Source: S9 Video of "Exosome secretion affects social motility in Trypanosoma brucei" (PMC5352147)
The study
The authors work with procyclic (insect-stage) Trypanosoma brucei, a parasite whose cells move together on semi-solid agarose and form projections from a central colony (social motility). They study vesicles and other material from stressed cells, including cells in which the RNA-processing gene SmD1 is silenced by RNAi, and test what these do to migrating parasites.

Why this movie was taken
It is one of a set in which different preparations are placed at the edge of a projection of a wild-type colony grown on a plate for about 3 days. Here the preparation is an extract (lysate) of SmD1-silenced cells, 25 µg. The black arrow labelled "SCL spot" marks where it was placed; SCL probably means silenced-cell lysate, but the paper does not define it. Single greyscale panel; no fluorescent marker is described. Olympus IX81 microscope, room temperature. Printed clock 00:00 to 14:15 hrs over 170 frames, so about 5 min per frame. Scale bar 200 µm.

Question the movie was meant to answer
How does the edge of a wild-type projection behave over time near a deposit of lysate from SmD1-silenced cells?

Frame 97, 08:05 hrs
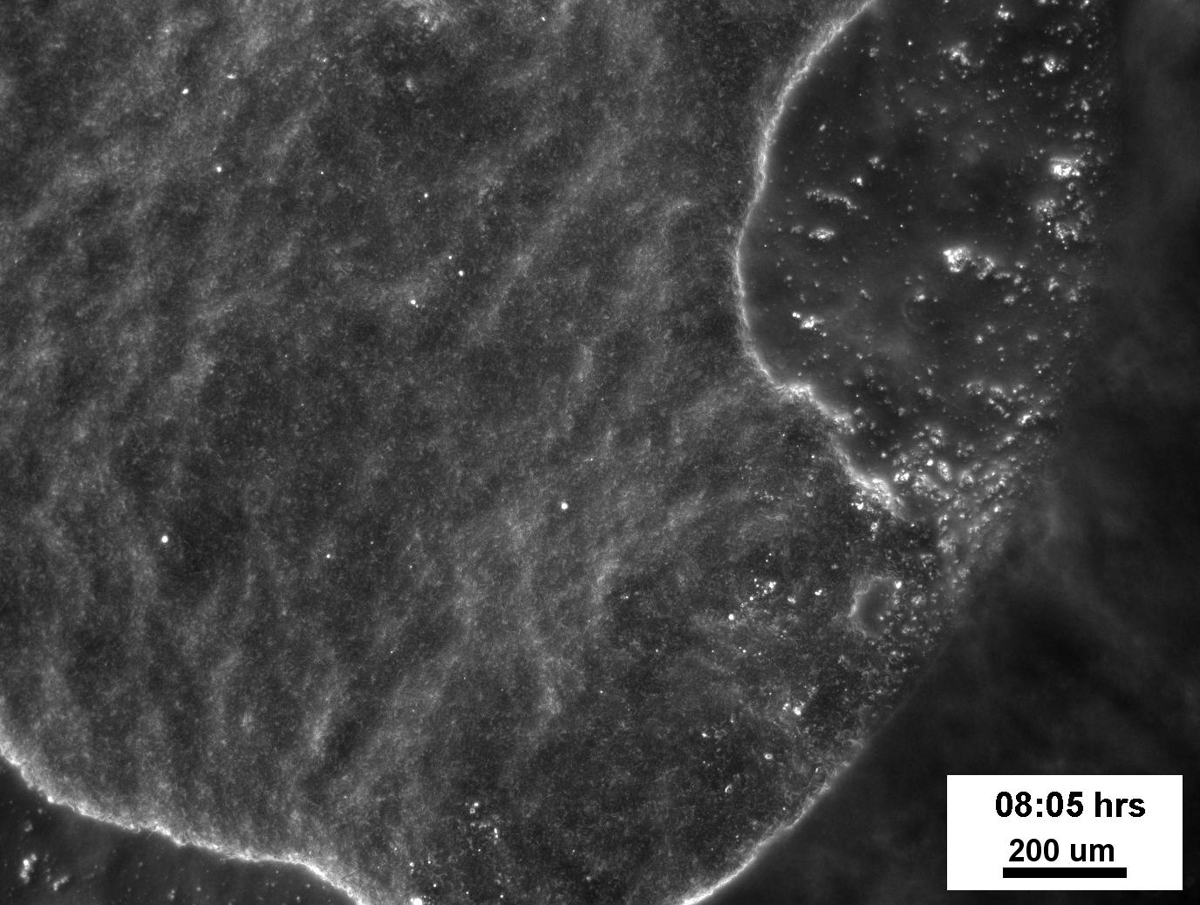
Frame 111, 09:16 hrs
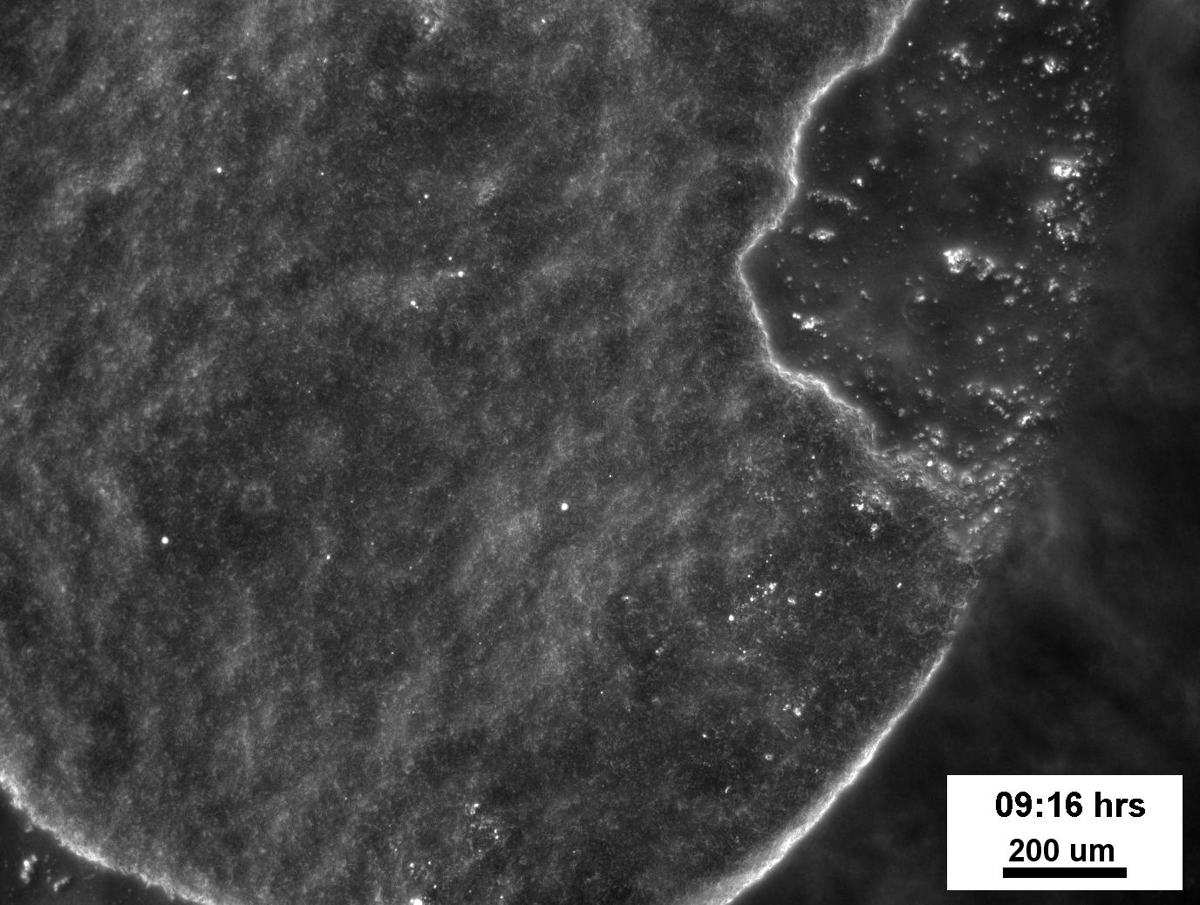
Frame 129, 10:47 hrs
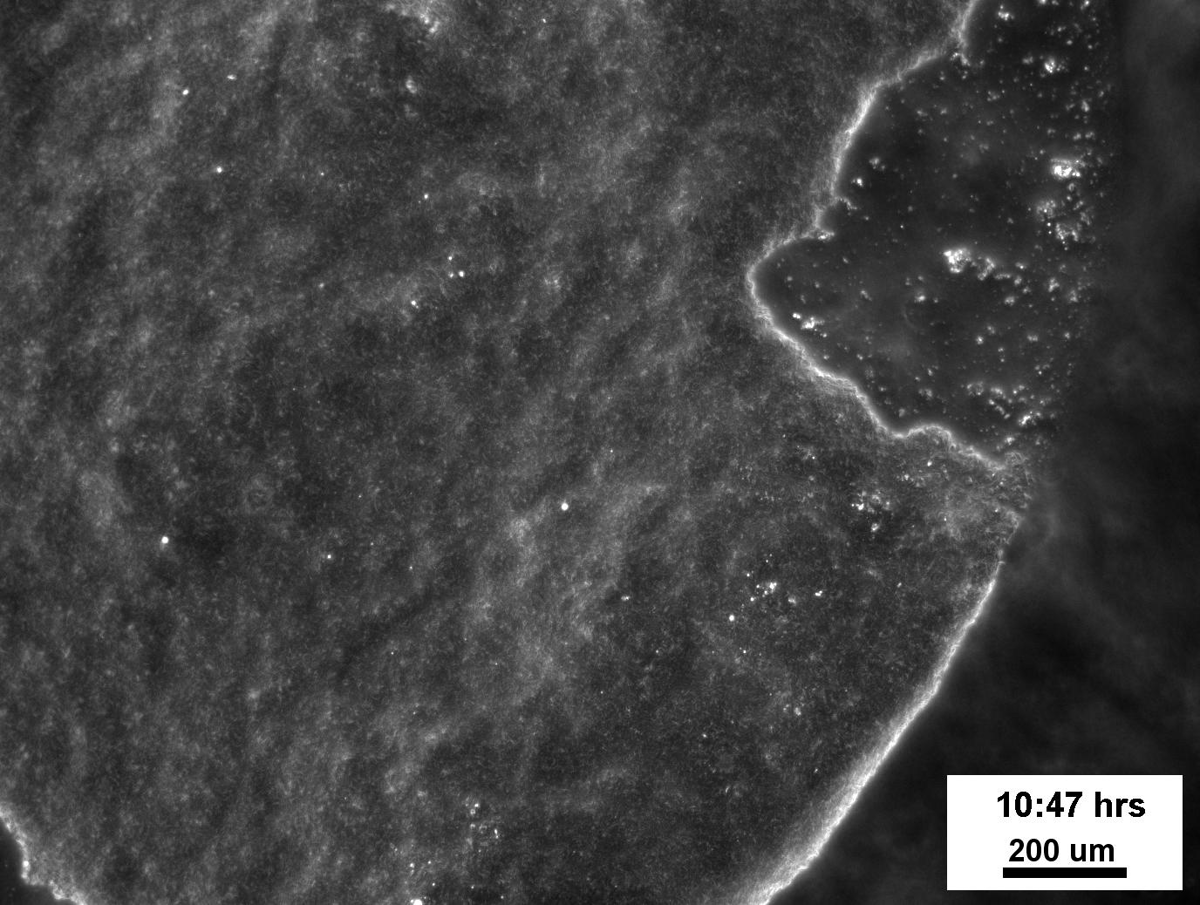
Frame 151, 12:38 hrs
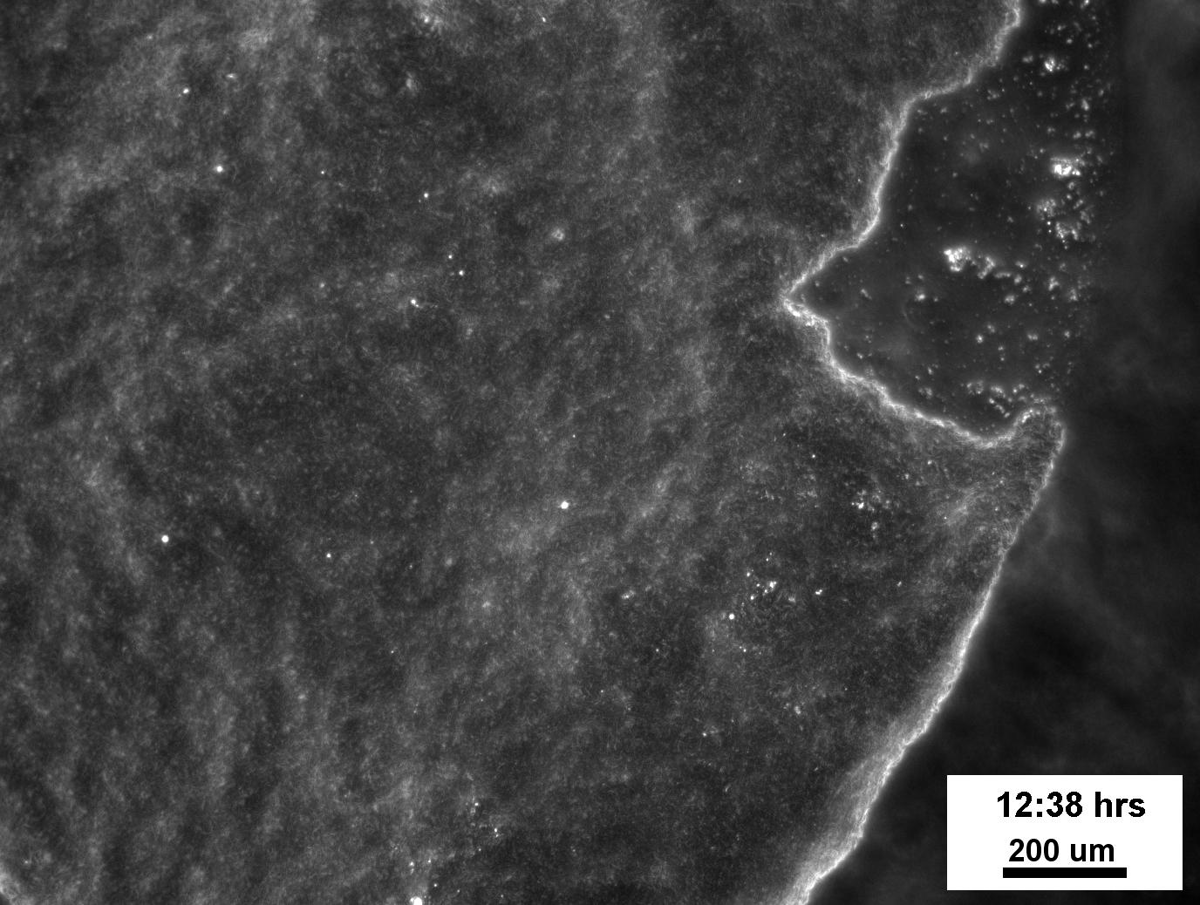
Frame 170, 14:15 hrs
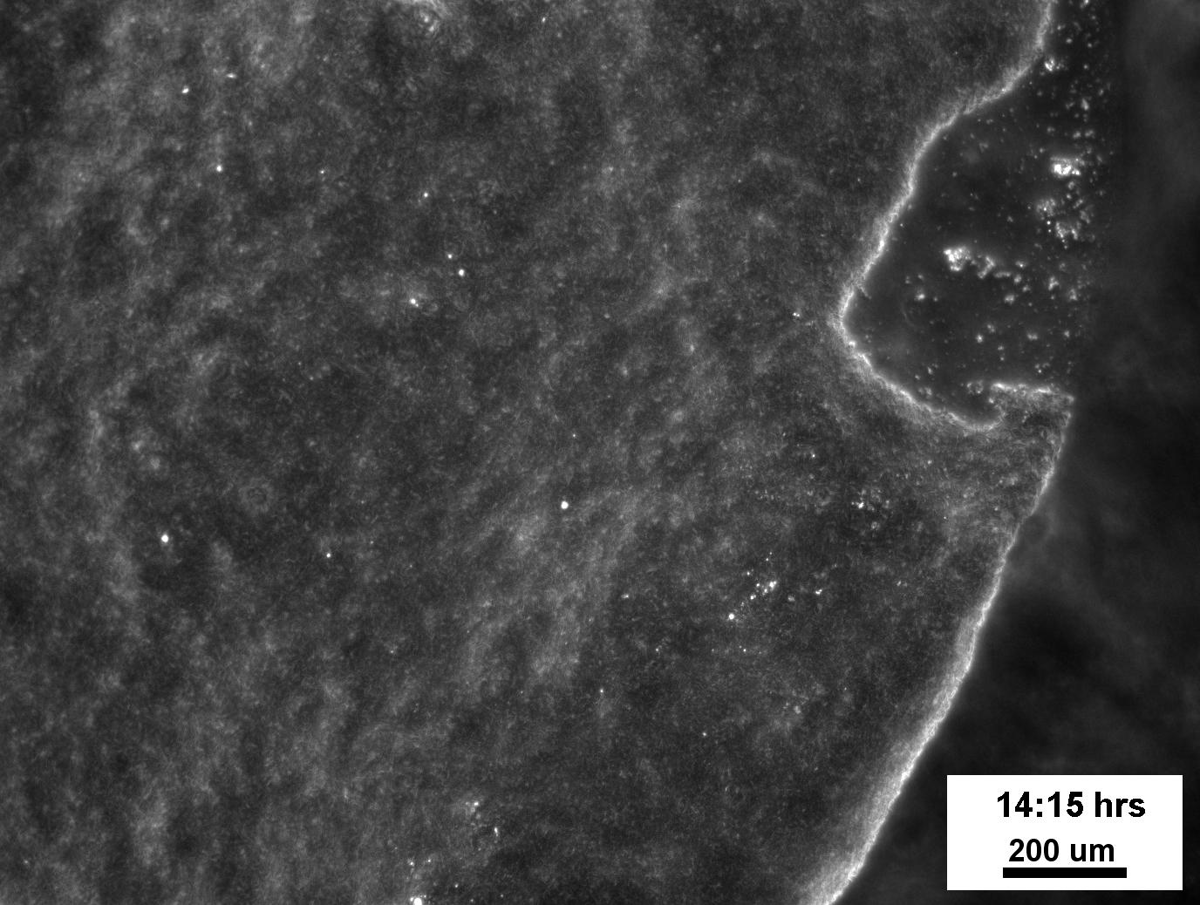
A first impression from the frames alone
The community over the crossed dense lysate stays darker and less streaked than the older sheet. Behind the bright border rim the covered band looks smooth and dark from about 08:05 to the end, while a bright streaked zone persists just inward of it. If cells were simply backing up at the border, a brighter, more crowded layer might be expected there. Cells may be fewer, in a thinner film, less collectively ordered, or weakly affected by lysate. This could be a subtle effect that front position misses.

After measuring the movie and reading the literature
Slightly dark parasite patch over lysate, cause unproven
In the one lysate movie a sheet of trypanosomes looks slightly darker where it crossed a deposit of broken-cell material, but the bright zone that makes it stand out was already bright before any cells arrived and similar dark patches occur away from such a deposit, so no effect of the lysate on the cells is shown, although the dimness of the patch itself is not fully explained.

Do trypanosomes that have crossed a dense lysate deposit form a poorer community, seen as a smooth dark zone behind the pinned border? This rests on one movie and one deposit, and the test that would decide it, a blank or wild-type-lysate drop, is absent from the set.

The dark zone is there but slight: the whole band is about 5% darker and 9% less streaked than the oldest sheet. Most of it is in the core just behind the rim, about 9% darker than typical sheet, steady from about frame 101 to the end. A patch on nearly clean ground is darker and less streaked still.

Much of the visible contrast comes from the bright neighbour. That spot measured about 91 as bare ground and 83 to 86 once covered. Outside the band, bare-ground brightness predicts later sheet brightness (r 0.70 to 0.81; largest value among 63 spatial shifts 0.41). The pattern stays fixed for hours while streaks are replaced within a frame. So the bright zone is background, not crowding.

The dim core is not explained that way. From the background it should be brighter by 8 to 15 grey levels. I expected glow from debris to account for this, but adjusting for debris widened the gap. Something dims this ground after coverage. Relief or film shading is plausible: S6 and S8 show dark tips on ground that was not dark before and lay outside any lysate. But in those tips activity relative to brightness rose, and here it did not, so the match is imperfect. A thinner or sparser layer at the drop margin is a serious rival.

A clear loss of activity is not seen. Change divided by brightness is 0.145 in the core, 0.147 elsewhere; a 20% static fraction would give 0.115. It is, however, about 10% lower than in sheet just inward, which is within spatial spread. Swimming speed and density are untested.

The paper reports only that lysate did not repel. Figs 10, 11 and 12 show no sheet texture over lysate. Krueger et al. describe constant motility inside such layers, with no comparable zone.

Verdict: a slight dim patch is real in the pixels; its bright neighbour is fixed background; shading is the likeliest cause of the dimness but only about even odds, and a lysate effect on the cells is unsupported.

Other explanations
(a) Thinner or sparser layer from drop-edge geometry: about 33%. For: unexplained residual; activity falls with brightness (r 0.75). Against: residual change given brightness only -0.33 (core -0.57) against spatial SD 1.27. Brightness cannot separate this from shading.
(b) Lysate chemistry lowers density, order or motility: about 8%. For: dimness is greatest over the dense deposit; about 10% lower change/brightness than just inward. Against: change/brightness equals the oldest sheet (0.147 band, 0.146); a simulated 20% static fraction would lower the core from 0.143 to 0.115, 10% to 0.129. A 10% loss would be hidden in spatial spread, and five-minute frames cannot give swimming speed.
(c) Young sheet not yet filled: about 4%. Against: matched-age comparison and flat course.
(d) Focus or camera: about 5%. Slow global dimming 71.4 to 65.5 affects all regions; local defocus not excluded.

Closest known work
PMC7987620 (passages read) is nearest: fluorescent single cells in the fluid layer on agarose are constantly motile in the interior and pause at the border. Same geometry; no lysate and no dark zone. What is left beyond it is only an unexplained dim patch of about 5 grey levels in one movie.
PMC5352147 (source, passages read): same movie, front position only.
PMC2813273 (passages read): dense cell accumulation at leading edges; no lysate, no dark inner zone.
PMC8807625, PMC11653114, PMC6491038 (abstract openings only): pH taxis, colony shape, thin-film swarm theory. Four searches found no report of this zone.

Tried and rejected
Lag since coverage: rejected by matched age. Longer-lived streaks: autocorrelation near zero in all regions. First background fit used windows close to arrival (r 0.88); replaced by a strict fit. Fixed background as the cause of the dim band itself: failed. Debris glow as the reason for that failure: tested and not supported overall. My earlier statement that shading is the main cause of the whole finding is narrowed accordingly.

